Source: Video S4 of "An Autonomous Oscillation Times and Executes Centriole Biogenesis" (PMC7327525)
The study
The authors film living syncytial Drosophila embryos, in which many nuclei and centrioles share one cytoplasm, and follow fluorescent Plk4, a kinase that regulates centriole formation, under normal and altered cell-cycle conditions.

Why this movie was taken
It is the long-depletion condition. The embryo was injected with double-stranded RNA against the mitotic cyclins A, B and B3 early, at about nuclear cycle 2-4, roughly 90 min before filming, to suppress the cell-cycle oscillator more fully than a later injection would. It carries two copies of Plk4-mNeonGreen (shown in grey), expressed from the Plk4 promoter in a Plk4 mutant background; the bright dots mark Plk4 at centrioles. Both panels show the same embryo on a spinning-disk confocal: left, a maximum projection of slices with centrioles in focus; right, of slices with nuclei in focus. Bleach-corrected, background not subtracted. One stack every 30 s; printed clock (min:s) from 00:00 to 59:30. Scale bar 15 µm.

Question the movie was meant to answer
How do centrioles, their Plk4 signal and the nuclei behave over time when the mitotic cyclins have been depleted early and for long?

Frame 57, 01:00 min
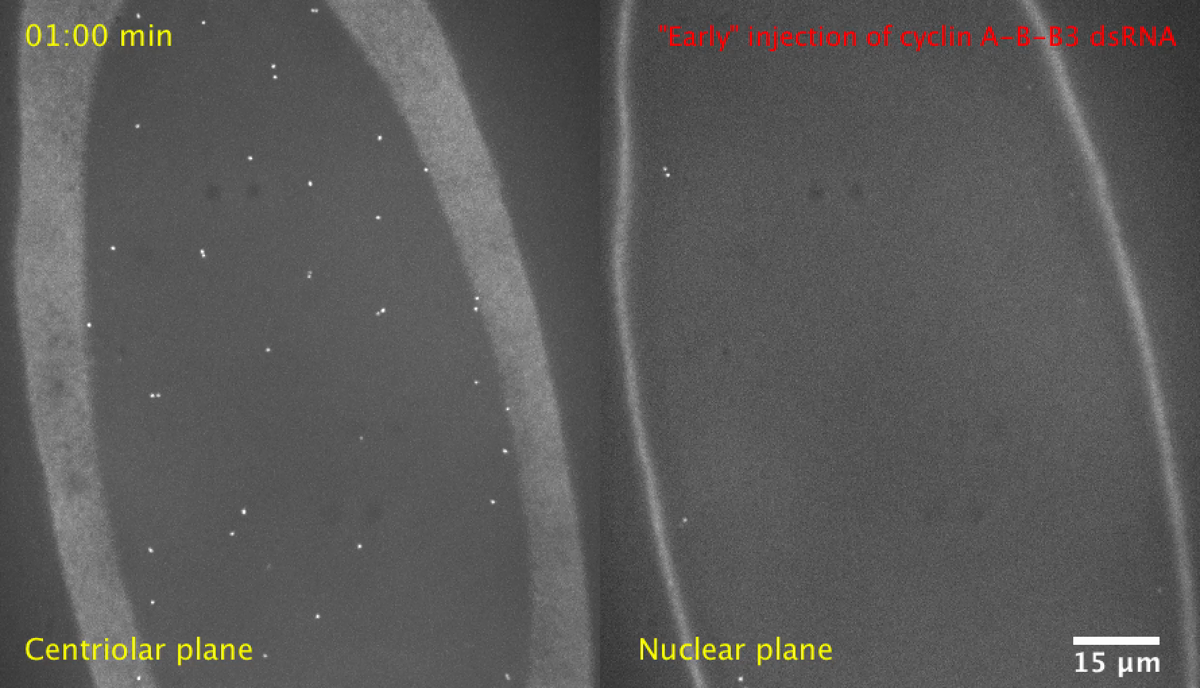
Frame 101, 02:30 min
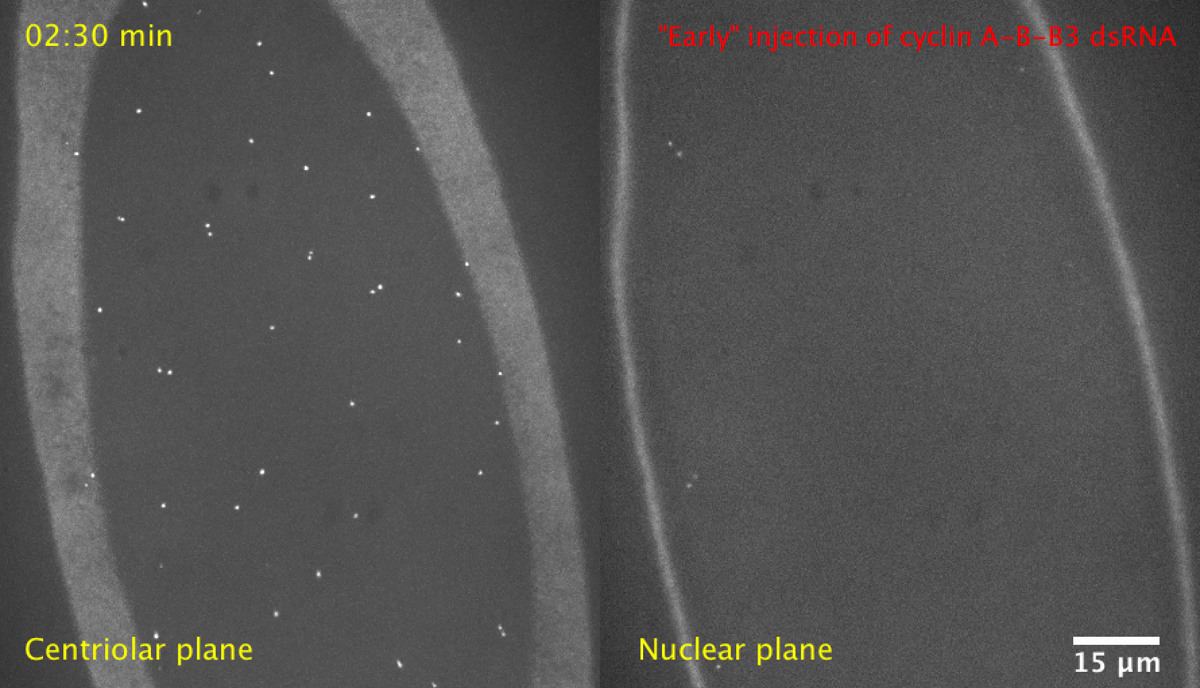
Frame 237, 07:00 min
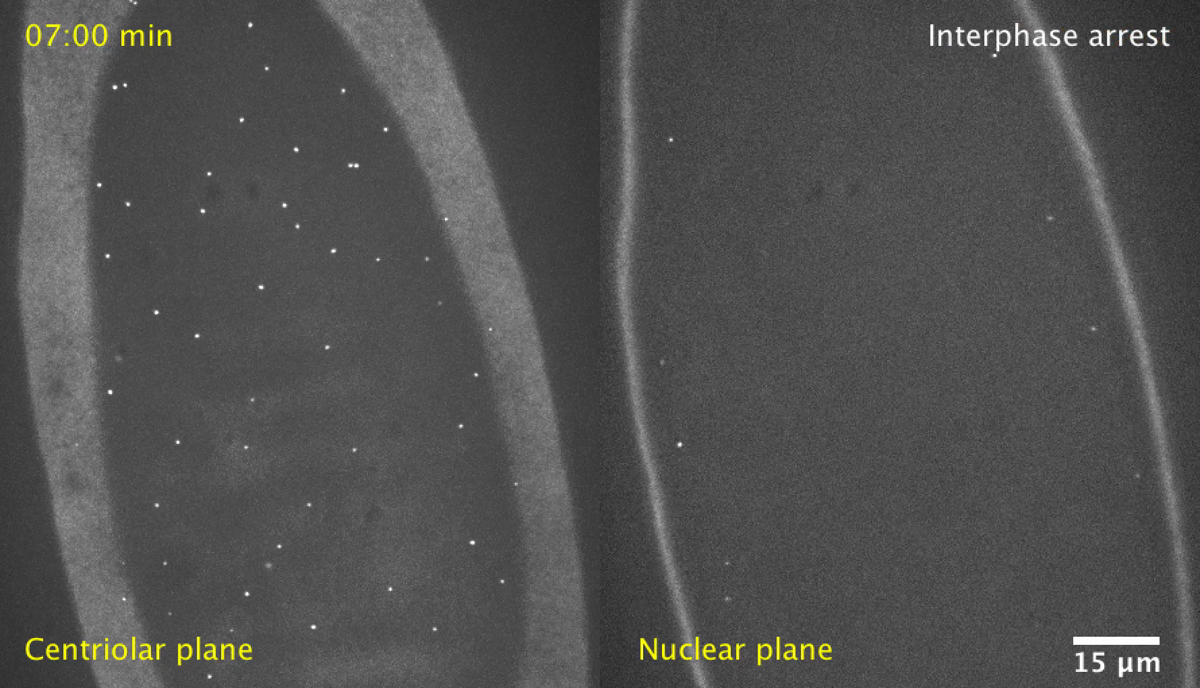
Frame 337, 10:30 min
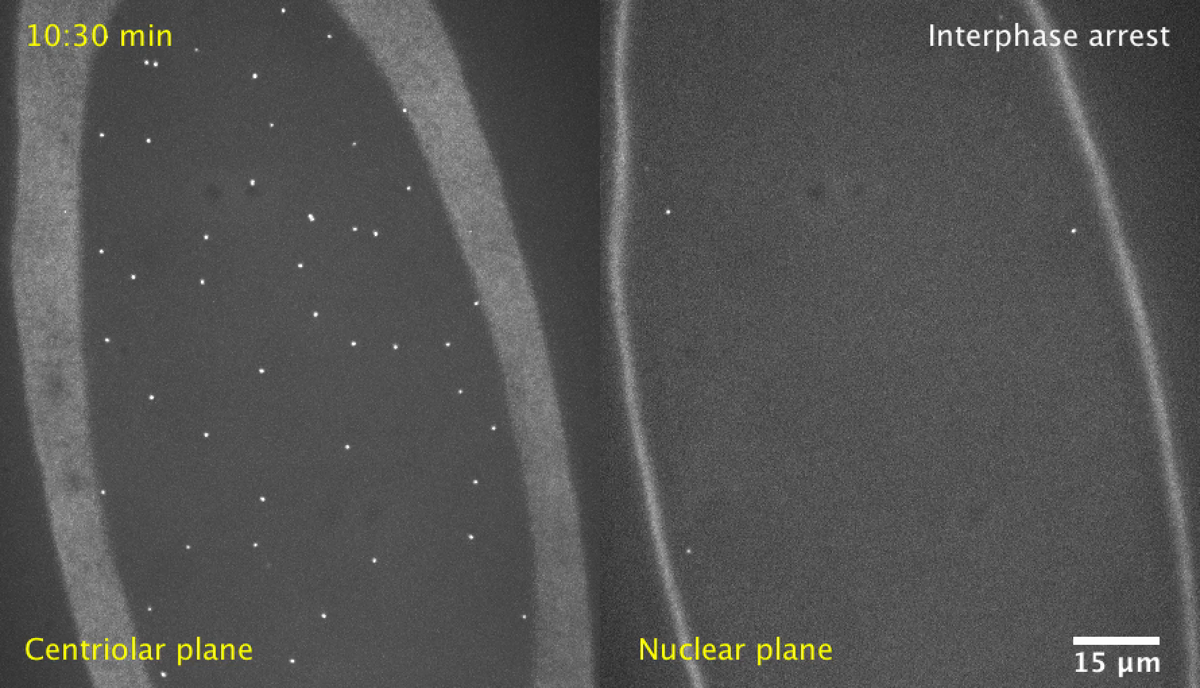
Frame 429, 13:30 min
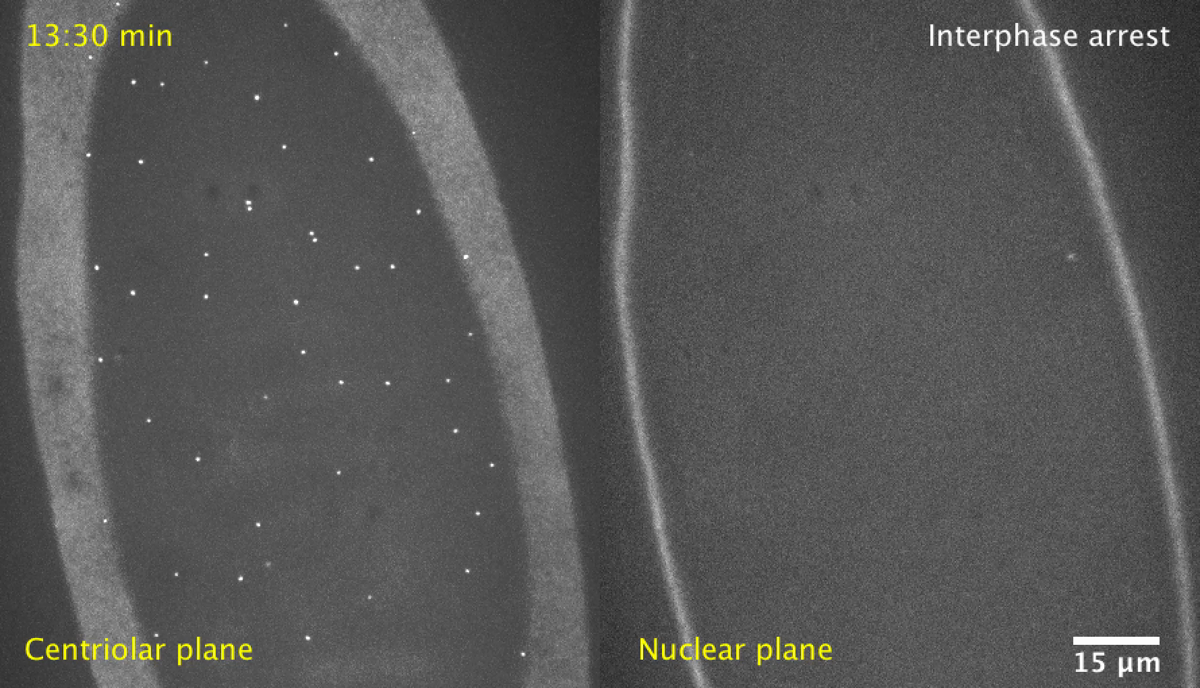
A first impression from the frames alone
Splits are staggered but loosely clustered, and one sister pair restarts within minutes of each other. Seen: many pairs start splitting at 00:00-06:00, few until about 18:00, many at 19:30-30:30, few before 46:00, then more follow. Two sisters that parted by about 06:00 begin again near 30:00 and 35:30. Inference: each centriole may carry a timer set at its last disengagement that drifts from a shared start. Weak coupling through the cytoplasm is an alternative. One sister pair is too few to establish inheritance.

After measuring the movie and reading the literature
Centriole splits keep loose waves, sisters uncoupled
In one fly embryo whose cell-cycle engine was switched off, centrioles still split in loose waves roughly 26 minutes apart, but sisters born from the same split did not match each other in timing or in whether they split again.

What is untested comes first. This is one early-injected embryo, nothing in the movies tests cause, and only two sister pairs here have both re-split times.

Mitotic cyclins were depleted about 90 minutes before filming, and the authors describe the divisions that follow as stochastic. I asked whether splits are grouped in time and whether sisters keep common time.

The grouping is seen. Of 41 tracked splits, 15 fall in the first 12 minutes, 20 between 18 and 36, and 6 after 47, with none between 12 and 18 or 36 and 47. About 60 centrioles stay visible through the second gap. Grouping beats chance over the whole movie (p=0.007 to 0.018) but is borderline without the opening burst (p=0.05 to 0.07). All 13 measured intervals are 20 minutes or longer, with a mean of 28.

The named sisters are real: they parted by 1:30 and split again at 30:30 and 36:00. But any two centrioles differ in interval by a median of 6 minutes. Five of 11 sister pairs agree on whether to split again, against 5.3 by chance. In the later-injected movie S3, 11 sister pairs differ by 6.2 minutes and random pairs by 6.3. Inheritance is not supported.

Timers drifting from a shared start fit S3: the spread grows from 1.0 to 5.6 minutes, with a similar interval of about 26 minutes. In the main movie the widening is not significant. First and second split times correlate (rho 0.64, p=0.018), but two late centrioles carry much of this, and S3 gives 0.31 (p=0.13). Two tight clusters in S3 release spots within 1 to 7 minutes, so a strict minimum wait is not shown there.

Weak coupling is open. Independent timers rarely leave 36 to 47 minutes empty (P 0.002 to 0.018), but that window was chosen afterwards; testing the largest gap gives P 0.007 to 0.48 depending on assumptions. S3's second round sweeps along the embryo (rho 0.57), which suggests residual cell-cycle activity or an injection gradient there; the main movie's second wave does not sweep.

The paper has most of this. Its model starts centrioles in phase and lets them drift (Fig S8G-H). Fig 5F plots split times, with visible groups and gaps, although Fig S8E's legend says not coordinated in time. A later review says no obvious synchronization. What is left is modest: in this embryo loose synchrony survives about one round, and sisters do not share it.

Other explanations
1. Weak embryo-wide coupling, or a residual Cdk/cyclin pulse: about 25%. For: timer simulations put 4-6 splits in 36-47 min, where there were none (P 0.002-0.018). But that window was chosen after seeing it. With the largest gap tested instead of a chosen window, P runs from 0.007 to 0.48 depending on assumptions; models that give about the observed 26 later splits give 0.03-0.06 with all first-round centrioles and 0.14-0.31 if the three late first-round splits are left out. So the gap does not decide it. Also for: centrioles that did not re-split show a small Plk4 rise at 18-24 min (confounded by bleach correction and saturation), and S3's second round sweeps along the embryo (y rho 0.57, p=2e-8; Mantel 0.17, p<0.001; about 2 min per 100 px). Against: no sweep in S4's second wave (y rho 0.01), although its first wave hints at one (-0.51, p=0.053).
2. Splits without memory: under 5%. A memoryless simulation expects 6.6 splits at 12-18 min (none seen, P 0.001) and 12 at 36-47 (none seen).
3. Inherited sister timer: under 5%. S3 sisters 6.2 min, local non-sisters 5.3 min, p=0.78 for sisters being closer.
4. Focus or detection artefact: about 5%. Counts are steady in the gaps and strips show clean doublets.

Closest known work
PMC7327525 (source, opened) is nearest: same embryos, autonomous Plk4 oscillation, initial synchrony and its loss in the model. Left as new: a measured loose second wave in the early-injected embryo, and the negative sister test.
PMC8480978 (opened): review; arrested centrioles duplicate 'periodically without any obvious synchronization'. Here loose synchrony remains for about one round in one embryo.
PMC7608951 (opened): cyclin RNAi embryos continue to about eight centrosomes per nucleus, and adding the Cdk inhibitor Frs stops this, so residual Cdk is possible. No lineage timing in the passages read.
PMC5011938 (opened): S-phase-arrested sea urchin zygotes reduplicate centrosomes every 148 min on average (range 40-257): the same kind of variable period.
McCleland and O'Farrell 2008 was searched for, not found and not read.

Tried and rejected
The first tracker, without flow correction, broke identities at 8-9 min, when the cytoplasm shifts up to about 31 px per stack; replaced. The 29:30 split is an artefact. A first timer simulation used arbitrary ages for non-splitters (it too gave P 0.0005 for the empty 36-47 window) and was replaced, then by a largest-gap test that does not choose the window, which weakened the coupling case. An earlier sister count (5 of 10) left out one pair; corrected to 5 of 11. Plk4 brightness was not relied on: saturated peaks (2-21%), bleach correction, changing noise. S1 lineage tracking failed. S3 was tracked automatically: 14 second-wave splits checked by eye look real, but its first-round list is incomplete (17 found while counts rise from 62 to 115).
Tests still missing: a second early-injected embryo, direct Cdk activity, and enough sister pairs in this condition (two with both re-split times).

